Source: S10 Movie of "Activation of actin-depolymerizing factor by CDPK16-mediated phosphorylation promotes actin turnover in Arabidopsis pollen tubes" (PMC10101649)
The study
The authors ask whether and how the calcium-dependent protein kinase CDPK16 affects the actin-depolymerizing factor ADF7 and actin turnover in Arabidopsis thaliana pollen and pollen tubes, using mutants, biochemistry and live imaging.

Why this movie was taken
It is part of the description of where CDPK16 is found in the cell. It shows one pollen tube grown in vitro from a cdpk16-2 mutant plant (CRISPR/Cas9 allele) carrying genomic CDPK16 fused to eGFP under its own promoter. Green is CDPK16-eGFP, the only marker shown; there is no separate membrane or actin marker. Single panel, confocal fluorescence; whether each frame is one optical section or a projection is not stated. The white asterisk, at the left, indicates the growth direction of the tube. One frame every 3 s, with a printed clock running from 0 to 450 s. Scale bar 10 µm.

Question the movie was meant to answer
Where in a growing pollen tube is CDPK16-eGFP located, and does its distribution change over time?

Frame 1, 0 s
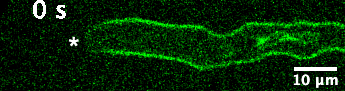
A pollen tube is a single cell that extends at its tip: vesicles delivered along actin fuse near the apex, adding membrane and wall, while the older shank behind largely keeps its shape. In pollen tubes generally, a tip-focused Ca2+ gradient helps coordinate this growth and actin turnover, and ADF-family proteins sever and disassemble filaments. CDPK16 is a kinase that could link the two, so where it sits determines which Ca2+ signals and actin-regulating substrates it can meet. Here its own promoter drives CDPK16-eGFP in cells lacking the normal kinase, so the signal should approximate the native distribution.

At the start, CDPK16 is concentrated along the cell periphery, tracing both flanks as thin, nearly continuous lines, consistent with the plasma membrane. N-terminal myristoylation anchors the related kinase AtCPK5 this way [PMC3668125], probably this one too. The lines fade over the last few micrometres, leaving the extreme apex only faintly marked; newly inserted membrane may not yet have recruited much kinase. The cytoplasm carries only a weak, diffuse signal. Starting about 40 µm behind the tip, CDPK16 also outlines two elongated loops in tandem, with a bright knot at the tipward end and a bright bridge between them. This resembles the eyeglass-shaped inner vegetative plasma membrane, which encloses the two sperm cells and is labelled by a lipid-anchored probe in Arabidopsis [PMC9909283, PMC8062503]. Without a sperm or membrane marker that identity is probable, not shown. One frame cannot yet show whether the tube is growing.

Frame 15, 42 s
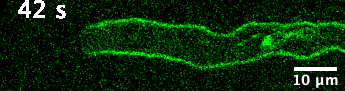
The tube is growing by tip extension: its faint apex has advanced about 1.4 µm in 42 s, roughly 2 µm/min, while the bends in the shank stay put. The CDPK16-marked flanks lengthen forward with the tip, but the signal climbs gradually, reaching about half its shank level 3-4 µm behind the apex and nearly the full level only by about 8 µm. At this speed, membrane left behind by the apex would take roughly 1.5-2 min to reach half, so the kinase accumulates slowly, either by recruitment from the cytoplasm or by lateral spread; these frames cannot separate the two. This fits the suggestion that the newest membrane carries little kinase, but does not prove it.

In the shank, the knot at the front of the paired loops is most compact around 15 s. From about 24 s, the knot and both loops drift together about 2 µm away from the tip, still joined by their bridge. A linked pair of sperm cells would move as one body like this, and sperm cells in Arabidopsis tubes are known to make forward and backward runs with pauses [PMC7921805]. The drift is also far slower than the streaming of small organelles typical of pollen tubes.

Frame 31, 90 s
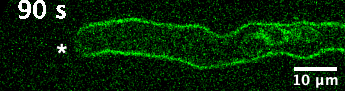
The tube keeps growing at its tip at a similar pace: the apex gains about 1.4 µm in 48 s, near 1.7 µm/min, while the shank bends hold their position. CDPK16 follows the newest flank onto the shoulders of the dome and continues around the apex as a thin, weak outline, slightly brighter than the cytoplasm behind it. Single frames lose and regain this line within the noise, but it is present across the interval, so a small apical pool exists. Continued growth with this profile suggests a steady balance, probably fresh exocytic membrane diluting CDPK16 at the apex while recruitment or lateral spread replenishes it behind.

In the shank, the backward drift of the paired loops ends at about 57 s. The leading loop then opens into a round ring, about 4-5 µm across with a dark interior, as expected for membrane around a cell. By 90 s the knot has moved about 2 µm toward the tip while both rings hardly move, and a thin arched strand reaches about 5 µm ahead of it. In the male germ unit, a membrane-wrapped tail links the sperm pair to the vegetative nucleus [PMC9909283]; knot and strand are probably that tail, although cytoplasmic strands could look similar.

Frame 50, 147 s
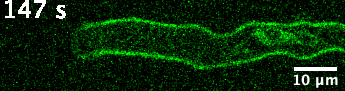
The tube is still extending at its tip, but more slowly: the faint apex gains about 0.7-1 µm in 57 s, less than 1 µm/min compared with nearly 2 before, with most of that by 120 s. Pollen tubes often vary their growth rate.

CDPK16 keeps its strong flank and weak pole pattern. The thin outline of the dome is detectable when neighbouring frames are taken together; its flicker from frame to frame is noise, not pulsed recruitment. The slower growth brings no obvious build-up of kinase at the pole, nor on the young flank 2-3 µm behind it. Simple dilution by new membrane would predict a rise there, so selective exclusion, endocytic removal or a membrane cue positioned relative to the tip may also contribute.

About 40 µm back, the two CDPK16-outlined rings stay almost in place, the leading one shifting less than 1 µm toward the tip. They lie in tandem, 7-8 µm from centre to centre, each with a darker interior and joined by a bright bridge. This favours membrane around two linked bodies, most simply the sperm cells, over a solid aggregate or a single vacuole.

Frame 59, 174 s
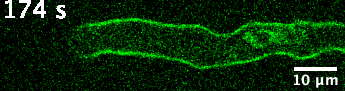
The CDPK16-outlined pair of rings is now moving toward the tip as one body. Front, rings and rear all advance about 2-2.5 µm in 27 s, slowly until about 160 s and then at roughly 7-8 µm/min, while the nearby flank bends stay fixed. Because both rings and their dark interiors shift by the same amount, this is real displacement rather than signal brightening in a new place.

After the earlier backward drift and pause, this forward run gives the stop-and-go, two-way movement known for sperm cells in Arabidopsis pollen tubes [PMC7921805]. In other work, actomyosin-driven streaming affects the speed of the male germ unit, and microtubules keep it following the tip [PMC11211427]; neither cytoskeleton is visible here, so the motor remains a guess.

At the tip, the apex advances only about 0.5 µm. CDPK16 stays strong on the flanks and weak at the pole, so its peripheral distribution has not visibly changed.

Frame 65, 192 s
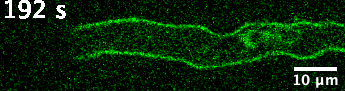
The pair of rings carrying CDPK16 keeps moving toward the tip: the front and leading ring gain about 1.2-1.4 µm in 18 s and the rear nearly 2 µm, while the nearby flank bends stay fixed. The front is a compact oblique band bordering the leading ring. The trailing ring is fainter but remains detectable, so the body has moved forward as a whole and closed up slightly rather than lost its rear. A flexible membrane around two linked cells, pulled by the cytoskeleton, would behave this way.

At the tip, the apex advances no more than about 0.4 µm, so growth remains slow. The detectable ends of the CDPK16-marked flanks seem to reach farther onto the shoulders of the dome, but this is within frame-to-frame variation of a weak line. The strong flank and weak pole arrangement persists.

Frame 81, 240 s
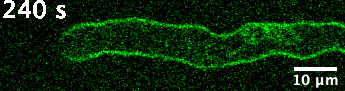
The tube resumes clear tip growth: after staying slow until about 204 s, the apex advances about 1.6-1.8 µm in the next 24 s, briefly 4-5 µm/min, before easing again by 240 s. Over the whole 48 s it gains about 2 µm, while the shank bends hold still. The faint edge makes the peak rate approximate, but a growth spurt is well supported. CDPK16 continues to trace the dome weakly; single frames at 231 and 240 s show the closed outline well, yet the pole signal is no stronger than before, so the spurt brings no measurable gain or loss of apical kinase.

The pair of rings pauses, its leading ring even slipping back about 0.5 µm by 240 s. Both rings remain, each around a darker interior. From about 216 s a thin CDPK16-marked strand runs from the leading ring along the opposite side of the tube to a faint loop about 10 µm ahead. This would fit the tail that connects sperm cells to the vegetative nucleus, which normally leads them, but it could also be a cytoplasmic strand beside a vacuole.

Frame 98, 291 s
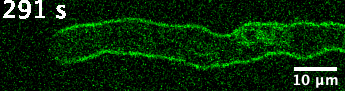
The tube keeps extending at its tip, gaining about 2 µm in 51 s at a fairly steady 2.4 µm/min, while the shank bends stay fixed. The pole keeps its weak CDPK16 outline, although it sinks into the noise in single frames such as 291 s; this is not evidence that the pole fades as the tip advances.

The strong flank signal is itself moving with the tip. The flank about 10 µm behind the apex stays bright, but the stretch that began about 12 µm behind and now lies about 20 µm behind has lost roughly a quarter of its CDPK16 on both sides. The line has not become wider and the distant shank has hardly dimmed, so bleaching or focus alone is unlikely. CDPK16 therefore probably leaves membrane as it ages into shank, as well as joining it near the tip.

From about 255 s the pair of rings resumes moving toward the tip, by about 1.5-2 µm, and its front reaches the inward bend of one flank. The leading ring keeps a clear dark centre. The strand and loop ahead fade by about 285 s, through movement or a change of focus. The tube is still 6-7 µm wide at the bend, so the rings need not be squeezed there.

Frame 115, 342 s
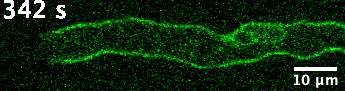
The tube keeps extending by tip growth: its faint apex gains about 2 µm in 51 s, a steady 2.4 µm/min, while the shank bends stay put. CDPK16 still outlines the dome weakly, though in single frames the pole line often sinks into noise, as at 342 s. The brightest flank zone, around 10 µm behind the apex, moves forward with growth, while the membrane it leaves behind continues to dim. The pattern is thus carried with the tip, with kinase gained near the front and probably lost behind.

The front of the sperm-like pair is drawn out: it advances about 3-3.5 µm along the inward bend of one flank, while the leading ring gains about 1.5 µm and the rear about 1 µm. The knot ahead of the leading ring brightens and tapers the body. A pull on the tail that normally links the sperm cells to the vegetative nucleus could produce this shape, with the ring-enclosed cells following; the force itself is not visible.

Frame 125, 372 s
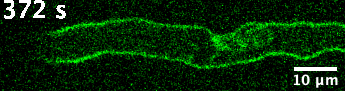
The pair of rings carrying CDPK16 is now moving toward the tip as a whole: its front gains about 2.5 µm in 30 s, the leading ring about 2 µm and the rear about 3 µm, so the rear, which lagged before, is catching up. The front gathers into a dense knot against the inward bend of the flank. Behind it, the leading ring is still distinct at 348-360 s and then becomes harder to resolve as the two rings crowd together. From about 351 s, thin strands run obliquely from the knot toward the opposite flank, changing from frame to frame but still present at 372 s. The space ahead of the knot that they border is slightly darker than the cytoplasm, as a kinase-free vegetative nucleus or a vacuole would be; without a nuclear or vacuole marker, neither can be chosen.

At the tip, the apex advances about 1 µm, consistent with continued growth that may be slowing. The faint outline around the pole remains barely detectable, and the flank-dominated distribution is otherwise unchanged.

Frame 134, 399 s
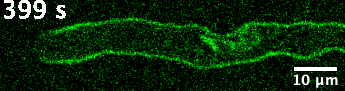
The pair of rings carrying CDPK16 keeps moving toward the tip and is now passing the inward bend of the flank: its front gains about 2-2.5 µm in 27 s and its rounded rear nearly 3 µm. Until about 384 s the front knot merges with the flank, but from 390 s it is an oblique band separated from the flank line by a thin dark gap. The knot is therefore more likely internal membrane lying against the plasma membrane than a fold of it. Behind the band, a small, elongated leading ring and a rounder trailing ring can still be told apart, so the two enclosed bodies seem to turn the bend one after the other. The thin strands toward the opposite flank weaken but persist to about 393 s, suggesting a tether or cytoplasmic strand travelling with the body.

At the tip, growth slows to about 1 µm/min, the apex gaining only about 0.5 µm. The weak CDPK16 outline of the pole stays below the flanks, so the distribution has not shifted toward the apex.

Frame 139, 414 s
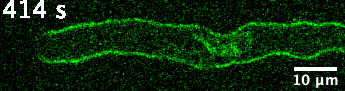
The pair of rings carrying CDPK16 keeps moving toward the tip past the inward bend: its front gains about 1.2 µm in 15 s and its rear about 2 µm. That is roughly 5-8 µm/min, well above the tube's average extension, so it is being drawn along inside the cell rather than carried with the elongating wall. Even so, after its earlier pauses and reversals it lies about 37-38 µm behind the tip, only slightly closer than at the start. Keeping pace with the tip by uneven runs suits the male germ unit; in other work, streaming driven by actomyosin affects its speed and microtubules keep it following the tip [PMC11211427].

The sharp oblique front band holds until about 405 s, then dims as signal fills the gap to the body behind, and the individual rings are hard to resolve here, through rotation, crowding at the bend or a focal shift.

At the tip, any advance is about 0.2 µm, so extension has nearly stalled for the moment. The weak CDPK16 outline of the pole does not change measurably, and the flanks still dominate.

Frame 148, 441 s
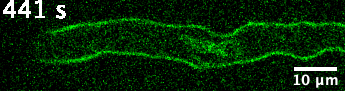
The pair of rings carrying CDPK16 keeps moving toward the tip at about the same average pace, 6 µm/min: its front and rear each gain about 2.5-3 µm in 27 s, the rear easing toward the end. Its steep front band swings into a longer, shallower diagonal that reaches ahead like a drawn-out tail. Once past the bend, the trailing ring is clear again, by 432-441 s showing a rounded outline about a darker interior. The enclosed body has thus kept its form through the turn, as a membrane-wrapped sperm cell should; the leading ring is no longer separable from the diagonal mass. The structure now lies about 35 µm behind the apex, so it has gained on the tip rather than kept a fixed spacing.

At the tip, the apex advances only about 0.2-0.3 µm, with none measurable after about 423 s. CDPK16 keeps its weak outline of the dome; the apparent opening of the pole, and one flank line ending farther back at 441 s, are within noise. The flanks still dominate.

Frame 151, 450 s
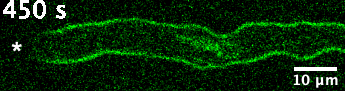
The tube shows no measurable tip advance in these last 9 s, continuing the near-stall of the preceding interval, and its peripheral CDPK16 does not change. The front of the sperm-like pair reaches about 1 µm farther, about 34 µm behind the apex, as a thin tail ahead of a dense diagonal mass, while its rear hardly moves.

Over the whole movie, CDPK16 stays strongest on the flank plasma membrane and weak, but present, at the pole. The brightest zone, around 10 µm behind the apex, advances with the growing tip: a stretch of flank that began about 12 µm behind it and ended about 24 µm behind lost roughly 40% of its signal, while the distant shank lost 10% or less. No lasting shift to the pole occurs. A weak cytoplasmic pool is also present, and a mobile pool outlines two linked rings, probably the membrane around the sperm cells. The kinase is thus placed where it could act on cortical actin regulators such as ADF7, but this movie reports neither its activity nor actin.

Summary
A pollen tube elongates only at its tip, where vesicle fusion adds membrane and wall, while the older shank keeps its shape. Between 0 and 450 s this tube's faint apex advanced about 12.5 µm, averaging 1.7 µm/min, while the shank bends stayed fixed. Growth ran near 2 µm/min to 90 s, fell below 1 µm/min until about 204 s, recovered with a brief spurt to about 2.4 µm/min, then slowed after 372 s, with no measurable advance after about 423 s.

CDPK16 marked the flank periphery, consistent with plasma membrane. Its signal rose from a weak but constant outline at the pole to about half its shank level 3-4 µm back, and peaked around 10 µm behind the apex. This bright zone moved forward with the tip, and the membrane it left behind dimmed. In single frames the pole outline flickered within the noise.

A weak signal filled the cytoplasm. A separate internal pool outlined two linked rings with a tail-like knot in front, probably the inner vegetative plasma membrane around the sperm cells. It drifted backward about 2 µm after 24 s, rested, ran forward at 160-192 s, paused until about 255 s, then moved past the inward bend to end about 34 µm behind the apex.

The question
CDPK16-eGFP lies mainly along the flank plasma membrane, with a weak cytoplasmic pool, little at the pole, and some on internal membrane rings. Its peripheral pattern is maintained relative to the tip (0, 147, 291, 399 and 450 s), so at a fixed place on the wall it first rises and then falls; no lasting shift to or from the apex appears. The internal pool moves and reshapes.

The movie answers clearly for the flank-dominated pattern, but only partly overall. It shows one tube, without a membrane or sperm marker, so plasma membrane and sperm identity are inferred; local focus limits claims about dimming. Kinase activity, Ca2+ and actin are not reported.

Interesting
1. CDPK16 is set by distance from the tip: slower growth at 90-204 s did not raise it at the pole or on the youngest flank, as simple dilution would predict, and flank left behind lost about 40% while the distant shank lost 10% or less. A lipid cue is one possibility, since probes for PtdIns(4,5)P2 are enriched from 2-3 to about 25 µm behind the apex [PMC7238183]. The pattern is well supported, the cause is a guess. Imaging with a PtdIns(4,5)P2 probe and a uniform membrane dye, photobleaching, and lipid-anchor mutants could test this.

2. The paired rings travelled about 18 µm, farther than the tip, with runs of 6-8 µm/min. Their linked, eyeglass shape matches the membrane around the sperm pair [PMC9909283], and CDPK16 also marks a small ring inside a grain in the companion germination movie. Movement is certain, identity probable. Sperm, vegetative-nucleus and tonoplast markers would settle it; latrunculin and oryzalin would separate actin from microtubule pulling. CDPK16 there could meet substrates around the sperm cells.

3. The new segment grows about 10° off the older axis, and in the first 230 s the outer flank of this turn carried about 1.3-1.5 times the CDPK16 of the inner flank 3 µm behind the apex, evening out by 6-8 µm. A tilted dome alone could give this, because the inner flank lies closer to the new pole. Ca2+ imaging and flank ratios measured along the membrane from the pole in many turning tubes, with a uniform membrane dye, could separate geometry from signalling.

